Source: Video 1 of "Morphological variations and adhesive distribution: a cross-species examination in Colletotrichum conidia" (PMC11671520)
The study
The authors compare spore (conidium) shape and the distribution of surface adhesive across several Colletotrichum species, plant pathogens that cause anthracnose. In C. graminicola, a maize pathogen, they also study actin during conidium development. Earlier work described actin cables running tip to tip along one face of mature falcate conidia, colocalized with an adhesive strip; when these cables develop was unknown.

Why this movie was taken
To follow actin over a long time-lapse at a single conidiogenous cell (the cell that produces conidia). The strain is C. graminicola CgAB221-17 expressing Lifeact-eGFP, which labels actin (green). No drug treatment is described. For imaging conidiogenesis, agar blocks were inverted on a coverslip with water and kept hydrated; imaging was by confocal microscopy. Panels: A, Lifeact-eGFP; B, transmitted light; C, overlay. Maximum Z-stack projection. Printed clock (HH:MM:SS) runs from 00:00:00 to 08:30:00; about 35 distinct frames suggest roughly 15 min steps (inferred). Scale bar 10 µm.

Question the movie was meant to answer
How is actin organised in a conidium over the course of its development, and when, if at all, does an actin array become visible?

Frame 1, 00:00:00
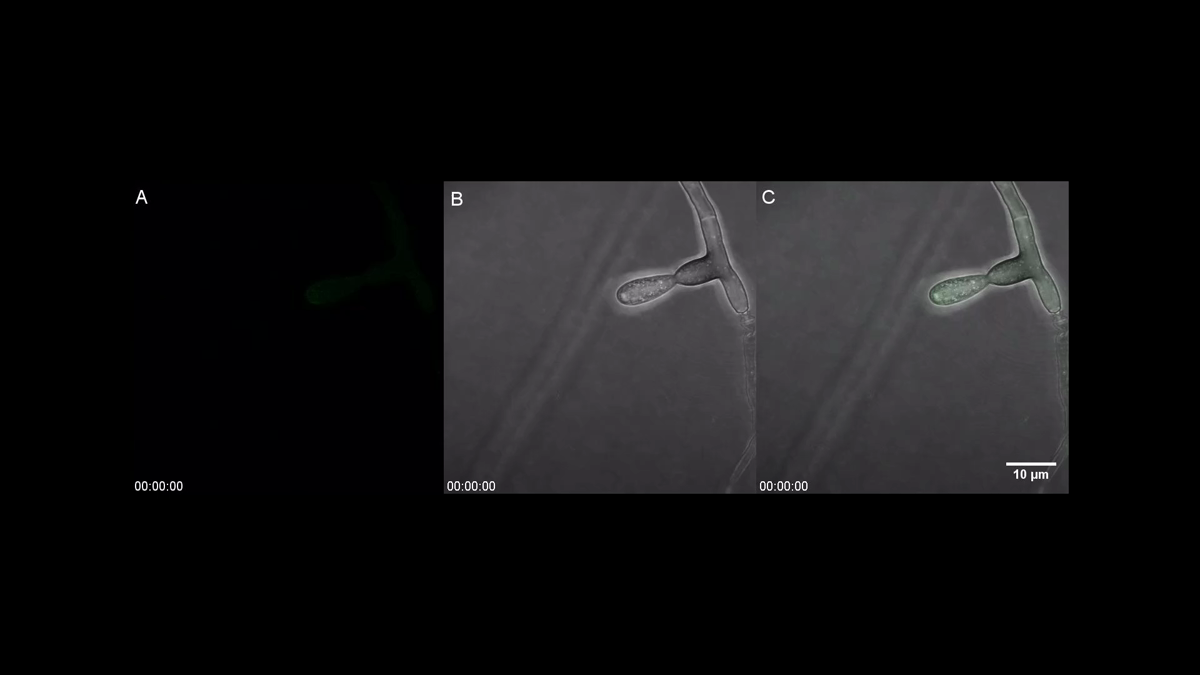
A conidiogenous cell of C. graminicola, a short swollen side branch on a septate hypha, is building a conidium by blowing out its tip through a narrow neck. Cytoplasm and wall-building vesicles normally pass through such a neck while turgor expands the young wall. A septum then closes the neck and the spore is released. In fungi generally, F-actin takes several forms in this work: cortical patches linked to endocytosis, cables that carry secretory vesicles, and a contractile ring at septation. Mature falcate conidia are known to carry cables from tip to tip along one face, beside the adhesive strip. Lifeact-eGFP, which binds F-actin but also leaves a diffuse unbound pool, should show whether that array is present during growth or assembles only later. It may not report every cable: in Aspergillus nidulans hyphae, Lifeact at low level marked patches, rings and the tip body but missed the tropomyosin-coated cables that serve secretion (PMC12422587).

At this point the conidium is still immature: it is club-shaped, about 12 µm long, rounded at its free end and tapered to the neck, without the sickle form. Its cytoplasm is granular, probably with vesicles and lipid droplets. Lifeact is faint and mostly diffuse, slightly stronger toward the free end, which would fit actin supporting apical expansion, though the thicker cytoplasm there could also contribute in a projection. No cables are visible, and whether a septum already closes the neck cannot be resolved.

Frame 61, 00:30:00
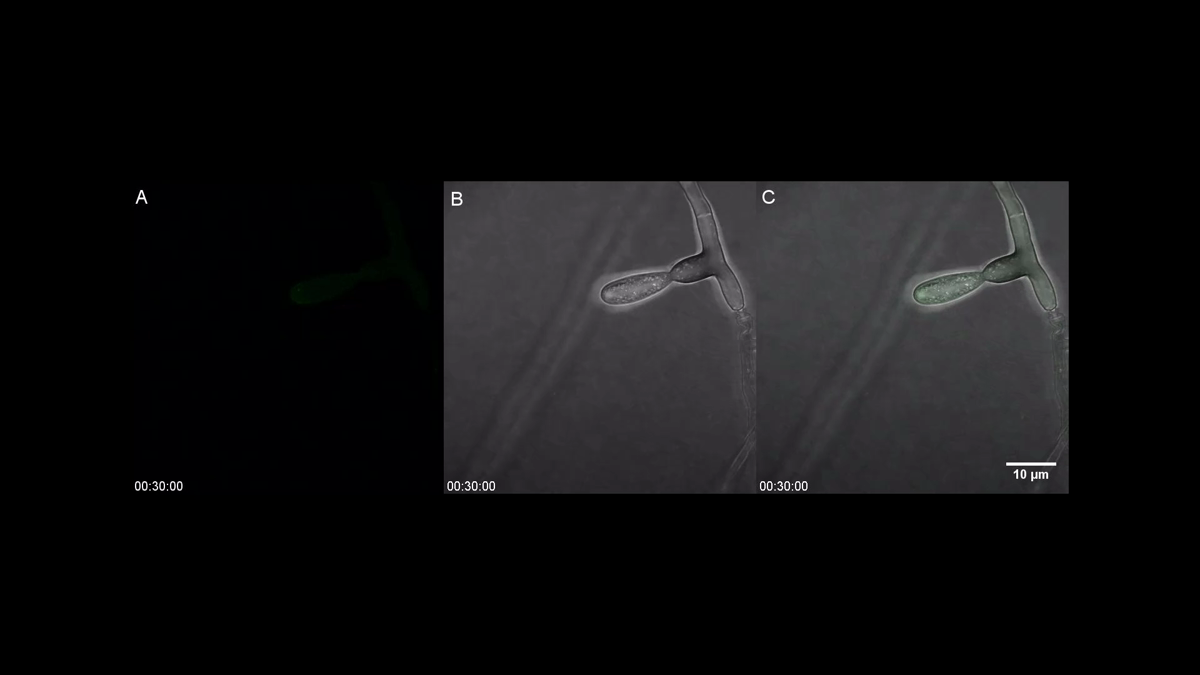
The young conidium is still growing and is doing so by polarized elongation rather than swelling evenly: it lengthens from about 12 to 14.5 µm while its width stays near 5-6 µm. The two quarter-hours contribute about equally, so extension is steady at roughly 5 µm per hour, slow compared with typical vegetative hyphal tips. The conidiogenous cell does not visibly shrink, so new material is probably supplied from the hypha through a still-open neck, although the neck's interior remains unresolved.

Lifeact stays enriched at the free end as that end advances, in a small zone that looks poorer in refractile granules than the rest of the spore. This strengthens the idea of apical actin guiding vesicle delivery and wall insertion there, but the signal is weak and without wall landmarks I cannot prove that growth is confined to the apex. No tip-to-tip cables are detectable, so elongation is proceeding without a visible version of the mature array.

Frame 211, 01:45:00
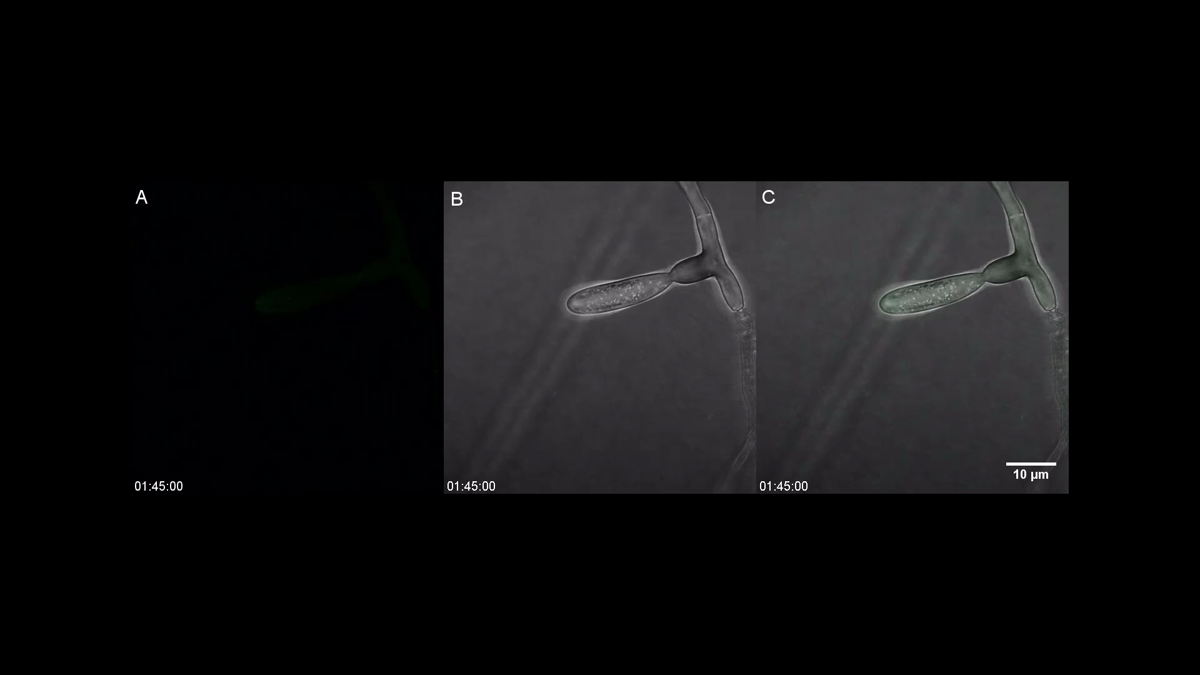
The conidium keeps elongating without a pause, growing from about 14.5 to 22 µm while its width holds near 6 µm. Extension of roughly 6 µm per hour, slightly faster than before, is spread fairly evenly over the interval. Turgor probably drives this while the side wall resists widening and new wall is added mainly at the free end. The conidiogenous cell keeps its size, so the hypha behind it is probably still feeding growth through the neck, although water uptake could supply part of the added volume.

The spore is now a long club, with at most a hint of asymmetry between its two sides. Its mean Lifeact falls by about a quarter while the conidiogenous cell holds steady, so general bleaching is unlikely. The spore body thereby reaches the mother cell's level, and the signal runs evenly through the neck. That fits a single shared cytoplasm being drawn into an enlarging spore. The extreme tip, again fairly clear of refractile granules, is the exception: it becomes relatively richer in Lifeact, about 1.7 times the mid-spore, which fits a persistent apical growth zone. The spore nears mature proportions with no detectable tip-to-tip cables, although faint filaments could be missed.

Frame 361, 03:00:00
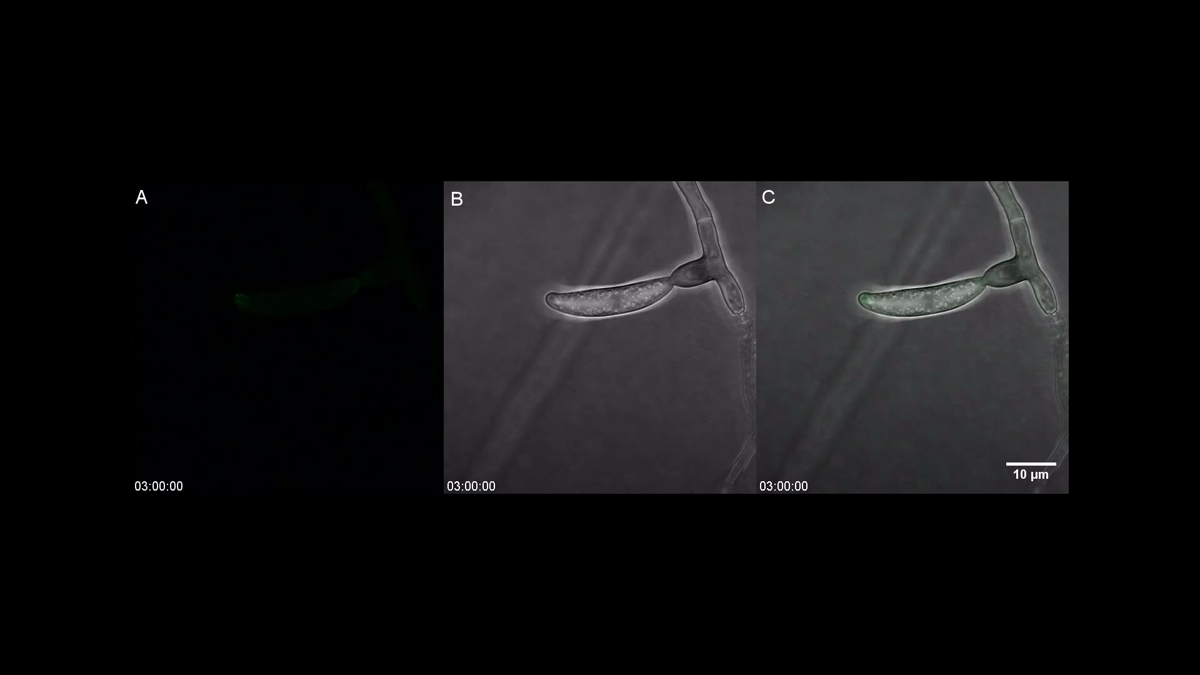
The conidium is finishing growth and taking on its sickle form. It lengthens from about 22 to 26 µm, but extension slows after 02:15 and is undetectable in the last quarter-hour. Meanwhile the blunt free end narrows and bends to one side, making one flank concave and the other convex. Probably the apical growth zone shrinks and wall is added or stretched unequally across it, since the body keeps its width.

The spore and its mother cell stop looking like one cytoplasm at 02:30. Until 02:15 Lifeact runs evenly through the neck; then the conidiogenous cell loses almost half its signal as a large vacuole-like body fills much of it, while the spore side brightens, leaving a sharp step at the neck. Smaller rounded bodies are also visible in the adjoining hypha. Vacuoles may be replacing exported cytoplasm, and exchange through the neck may already be restricted, though no septum is resolved.

Lifeact also gathers into a compact focus in the narrowing tip, about twice the mid-spore level, with weaker spots at the spore's base from 02:45. The tip focus fits actin patches or short filaments shaping the last wall; the basal spots could be early septation actin, but no ring is seen. A granule-poor patch, possibly a nucleus or vacuole, appears mid-spore. Curvature therefore arises before any detectable tip-to-tip cables.

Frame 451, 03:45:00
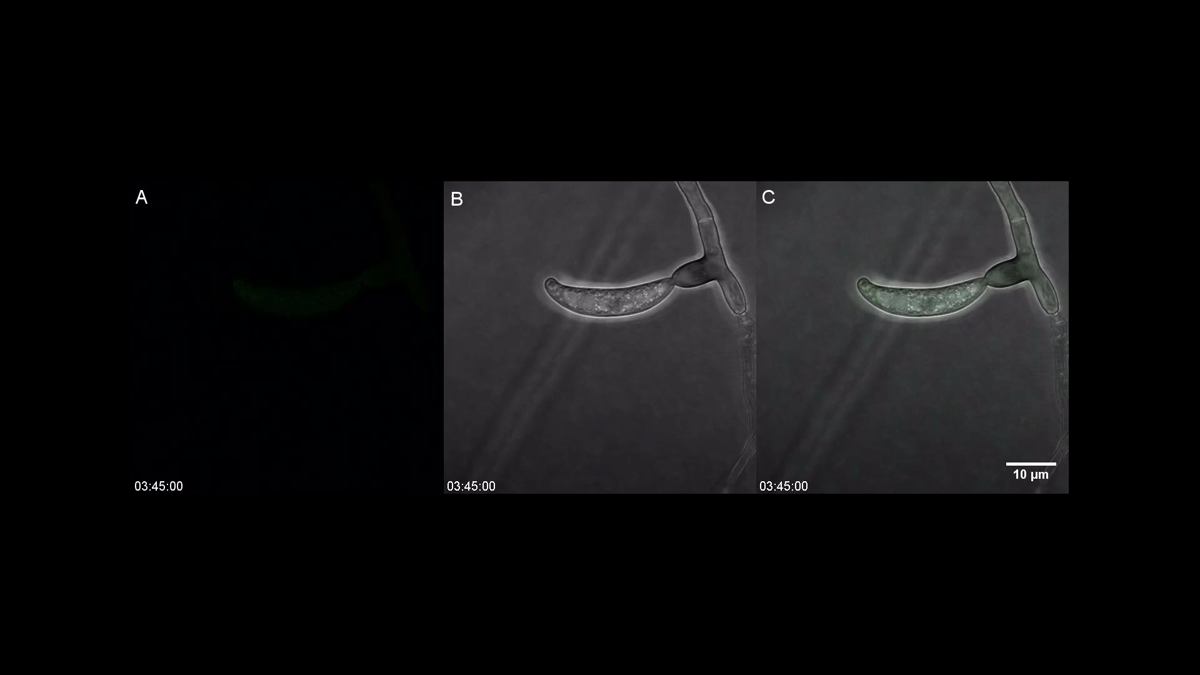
The conidium has stopped lengthening and is now deepening its sickle curve. Its span from neck to tip stays near 25-26 µm and its width is unchanged, while the free end hooks further toward the concave flank, steadily through the interval. Continued bending without extension suggests that small amounts of wall are still being added or stretched more on the convex flank, although rolling about the long axis could expose more of an existing curve.

The compact Lifeact focus at the tip weakens over the interval, most strongly in the first quarter-hour: the tip falls from about twice to about 1.2 times the mid-spore level. Part of this is a modest rise through the spore body, so actin is probably being redistributed from the apex as extension stops, rather than simply lost; a small focal shift could contribute. Small spots linger near the spore's base and weaken by the end; septation is possible, but no ring or septum is visible. The vacuole-like body in the conidiogenous cell is blurrier but still discernible, and that cell stays dimmer than the spore, so the two compartments remain distinct. No tip-to-tip cables are detectable.

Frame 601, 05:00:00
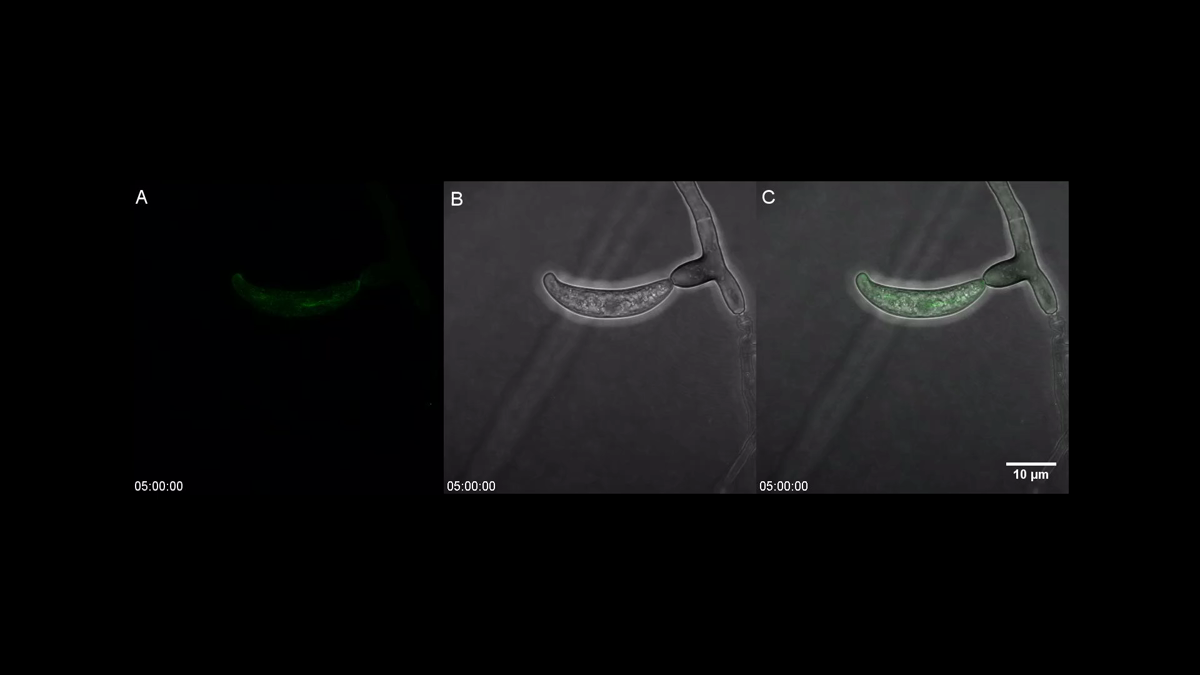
The full-sized conidium is switching from growth to internal reorganization, and its first elongated actin structures become visible. Length and width barely change and the curve stops deepening by about 04:30, so the sickle form is set. Mean Lifeact climbs throughout and roughly doubles, first as patchy brightening at mid-spore at 04:15 and at the distal tip at 04:30. In the last quarter-hour its brightest structures jump into streaks along the long axis, strongest in the half nearer the neck. These are probably bundling cables, an early stage of the mature array, but they do not yet form a continuous tip-to-tip line. A different focal depth could exaggerate their sudden appearance.

The hypha and conidiogenous cell do not brighten comparably, so the still-attached spore is probably assembling its own F-actin or accumulating more reporter. Actin at its base comes and goes: a spot peaks at 04:15, fades by 04:30, and at 05:00 a thin bright line lies across the base. That makes septation more plausible, though no ring or septum is resolved. A rounded granule-free body about 3.5 µm wide becomes distinct mid-spore, probably the nucleus, although a vacuole remains possible. In the conidiogenous cell the vacuole-like body is sharp at 04:00-04:30 and gone by 05:00, as if cytoplasm were refilling it.

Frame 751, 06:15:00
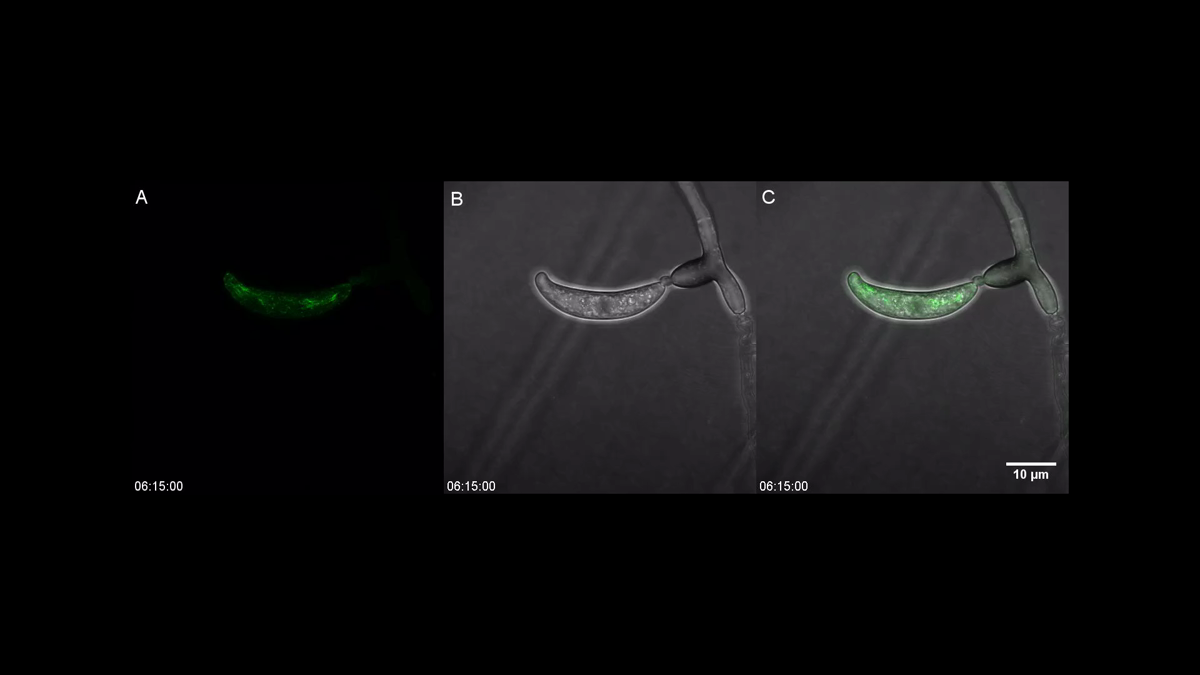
The conidium separates from its mother cell while continuing to build up its own actin, and the mother cell appears to begin another spore. At 05:15 Lifeact is brightest at the spore's base, as a spot and a short streak on the spore side of the neck; by 05:30 the base is rounded and a narrow gap has opened. This order strongly supports a septum having closed the neck, with septation actin probably included in the basal signal, though no ring is resolved and the streak may be cables or patches. The gap opens before anything visibly pushes the spore. The mother cell's apex looks drawn out at 05:45, and by 06:00 a small protrusion bridges the gap, about 2 µm long by 06:15. It is probably the next conidium initial.

Mean Lifeact in the spore continues the rise that began while it was still attached, gaining about 70%, with no comparable change in the mother cell. Separation therefore did not start the rise, but since 05:30 the spore must be sustaining it itself. Structure changes faster: the brightest elements jump at 06:00. At 05:45 a filamentous band about 12 µm long crosses the mid-spore body, yet by 06:15 it has broken into short streaks in both halves with a gap there. Cables are probably assembling and coming apart before any stable array forms.

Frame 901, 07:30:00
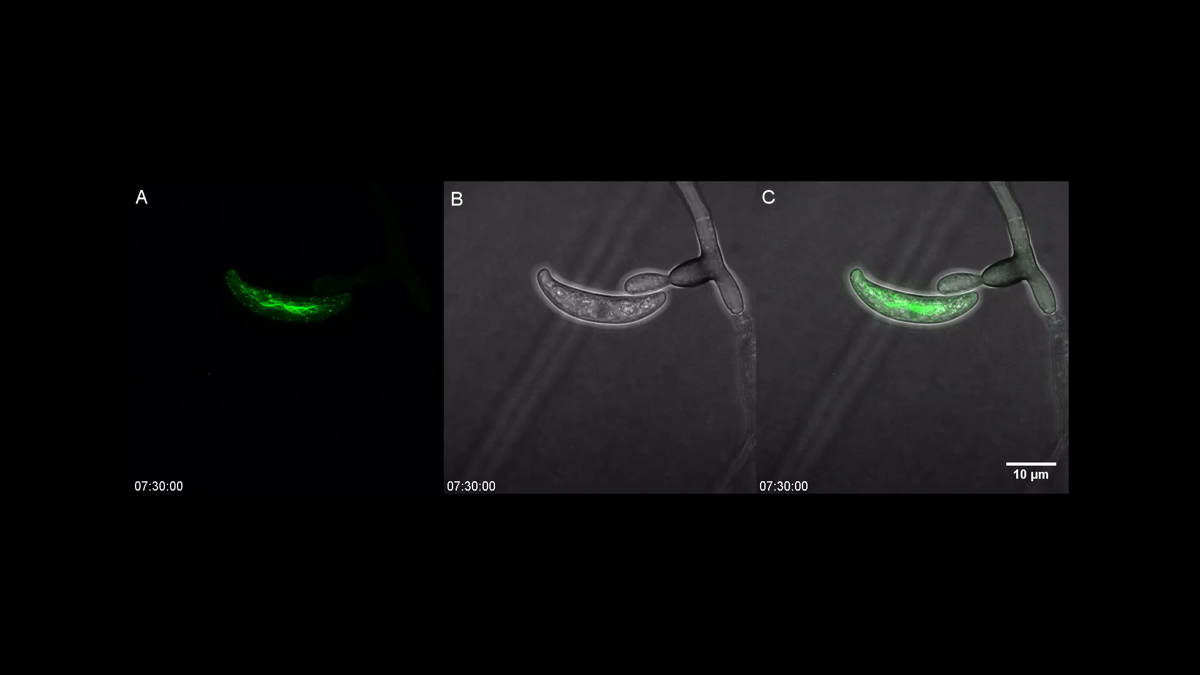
The released conidium is now assembling a sustained actin cable array, nearly four hours after elongation stopped and more than an hour after separation. Lifeact is still in short streaks at 06:30. By 06:45 these become longer filaments in the distal half and mid-spore, and from 07:00 they brighten and merge into several near-parallel cables along the long axis. The cables pass around or over the mid-spore body, now as a lasting, much brighter version of the transient crossing seen earlier. Streaks are probably being aligned and bundled, with continued polymerization: the brightest elements roughly double while the spore's diffuse signal rises much less. Overlapping cables already cover about 18 µm at 07:00 and about 20 µm, with a bright core of roughly 13 µm, at 07:30. Both ends hold mainly puncta, so the array is not yet tip to tip. The projection cannot show whether it lies along one face.

The earlier protrusion is confirmed as the next conidium: it elongates steadily to about 9 µm, roughly 6 µm per hour, matching its predecessor, and displaces the older spore's base sideways. Its faint, cable-free Lifeact, beside a bright neighbour, supports cable assembly as a late maturation step.

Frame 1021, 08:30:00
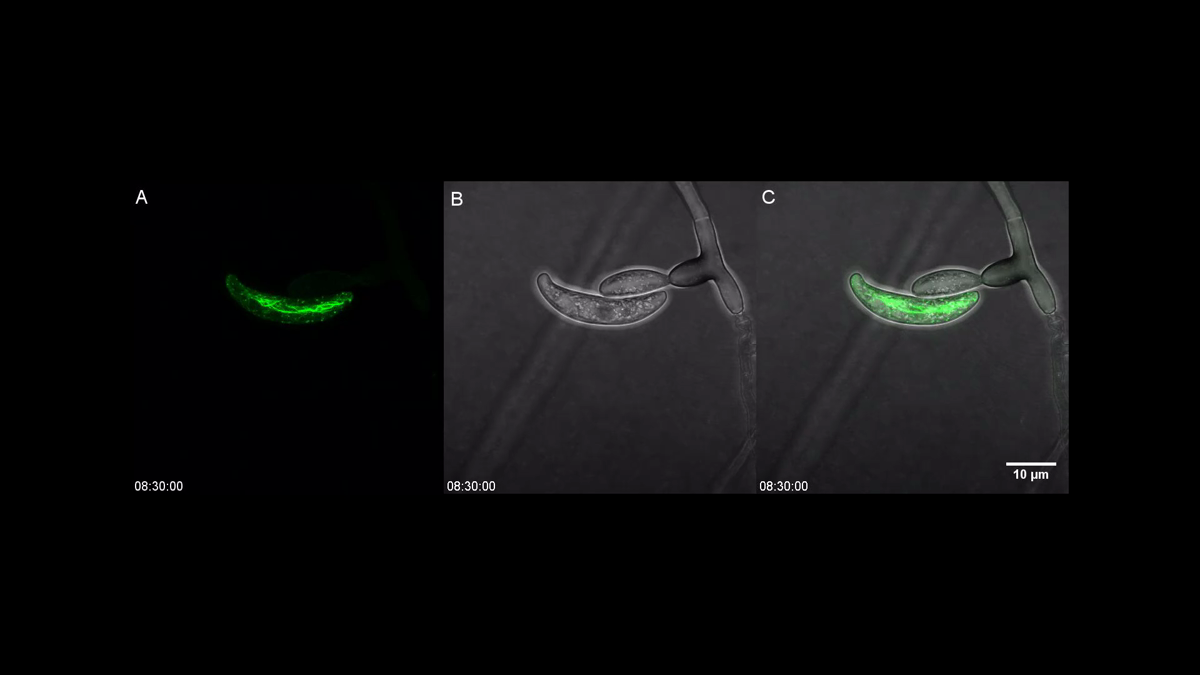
The mature conidium keeps remodelling its actin cables, and the array gains ground mainly toward the base. At 07:45 a second bundle is prominent in the distal half, and at 08:00 the main bundle lies nearer the base, with fine filaments at the distal tip. By 08:15 overlapping cables span more than 20 µm, nearly tip to tip. By 08:30 they reach further toward the base but retreat from the distal tip. Spore Lifeact still creeps upward while the brightest cables hold near the same level, so assembly has slowed and rearrangement dominates. Because the branching pattern changes every quarter-hour, cables are probably being polymerized, bundled and disassembled continuously, though slight spore rolling could contribute. Puncta, probably cortical endocytic patches, surround the bundle. The cables could serve adhesive secretion, but adhesive is unlabelled here and the projection cannot assign them to one face.

The next conidium elongates steadily from about 9 to 14 µm along the older spore's concave flank, with only faint, cable-free Lifeact, as its predecessor had at this length. The prominent array is therefore a post-growth, post-separation feature, apparently still dynamic at the end.

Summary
The conidiogenous cell makes conidia one after another at a single site, and each spore grows at its tip through a narrow neck. The first conidium elongates from about 12 µm at 00:00 to 26 µm by 03:00 at nearly constant width, probably driven by turgor and apical wall insertion. Lifeact is faint and diffuse, evenly shared with the mother cell, with weak enrichment at the growing tip. At 02:30 the two compartments diverge: the mother cell dims as a vacuole-like body fills it, while the spore brightens. The tip enrichment condenses into a focus as the sickle curve forms, then weakens by 03:45 as extension ends. Spore Lifeact climbs steadily from about 04:00, before visible separation, and is about sevenfold higher by 08:30 than at 03:45. Streaks first appear at 05:00. Signal at the spore's base, probably including septation actin, precedes visible separation by 05:30. A band crosses mid-spore at 05:45 but breaks up; lasting near-parallel cables form from 07:00, already covering about 18 µm, and are still rearranging at 08:30. Meanwhile a second conidium emerges by 06:00 and reaches about 14 µm by 08:30 without visible cables, as its predecessor did at that length. Growth and cable assembly are therefore successive phases in the first spore.

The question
The movie answers the timing clearly for one conidium, but the array's organization only partly. During growth and curving (00:00, 01:45, 03:45), actin is weak and diffuse with some tip enrichment, and no cables are detectable. Streaks begin at 05:00, after growth, and are prominent but interrupted at 06:15. A longitudinal cable array is clear from about 07:00 and nearly tip to tip at 08:15; at 08:30 it is bright but does not fully reach the distal tip. Early cables could be too fine, or of a kind Lifeact misses, as reported for secretory cables in Aspergillus nidulans (PMC12422587). High Lifeact levels also slow actin turnover in that fungus (PMC4860496), so the rising reporter could help stabilise the late cables. The maximum projection cannot show whether cables lie along one face, and adhesive is unlabelled. One spore cannot establish how variable the timing is.

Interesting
First, the sickle shape forms before any detectable cable array, so the cables probably do not sculpt it. Confidence is moderate, because actin could be missed. Actin inhibition before and after curving, with pulse-labelled wall, plus a tropomyosin marker, would separate early tip actin from later cables.

Second, the spore and mother cell diverge in Lifeact from 02:30, three hours before a gap opens, and only the spore then keeps brightening. The divergence is clear; its cause is not. Early closure of the neck, mother-cell vacuoles displacing cytoplasm, new reporter synthesis or polymerization could contribute. Photobleaching a soluble fluorescent protein on one side of the neck, summed Z-stacks and translation inhibition would distinguish them.

Third, the next conidium initiates within about half an hour of visible separation, after the mother cell's vacuole-like body has gone, and reaches 14 µm about eight hours after its predecessor did. Septation or cytoplasmic refilling may license the next round, perhaps linked to nuclear division. The sequence is clear, but causation is speculative from one cycle. Imaging more cycles with nuclear, vacuolar and septin markers, plus delayed septation, would test it.

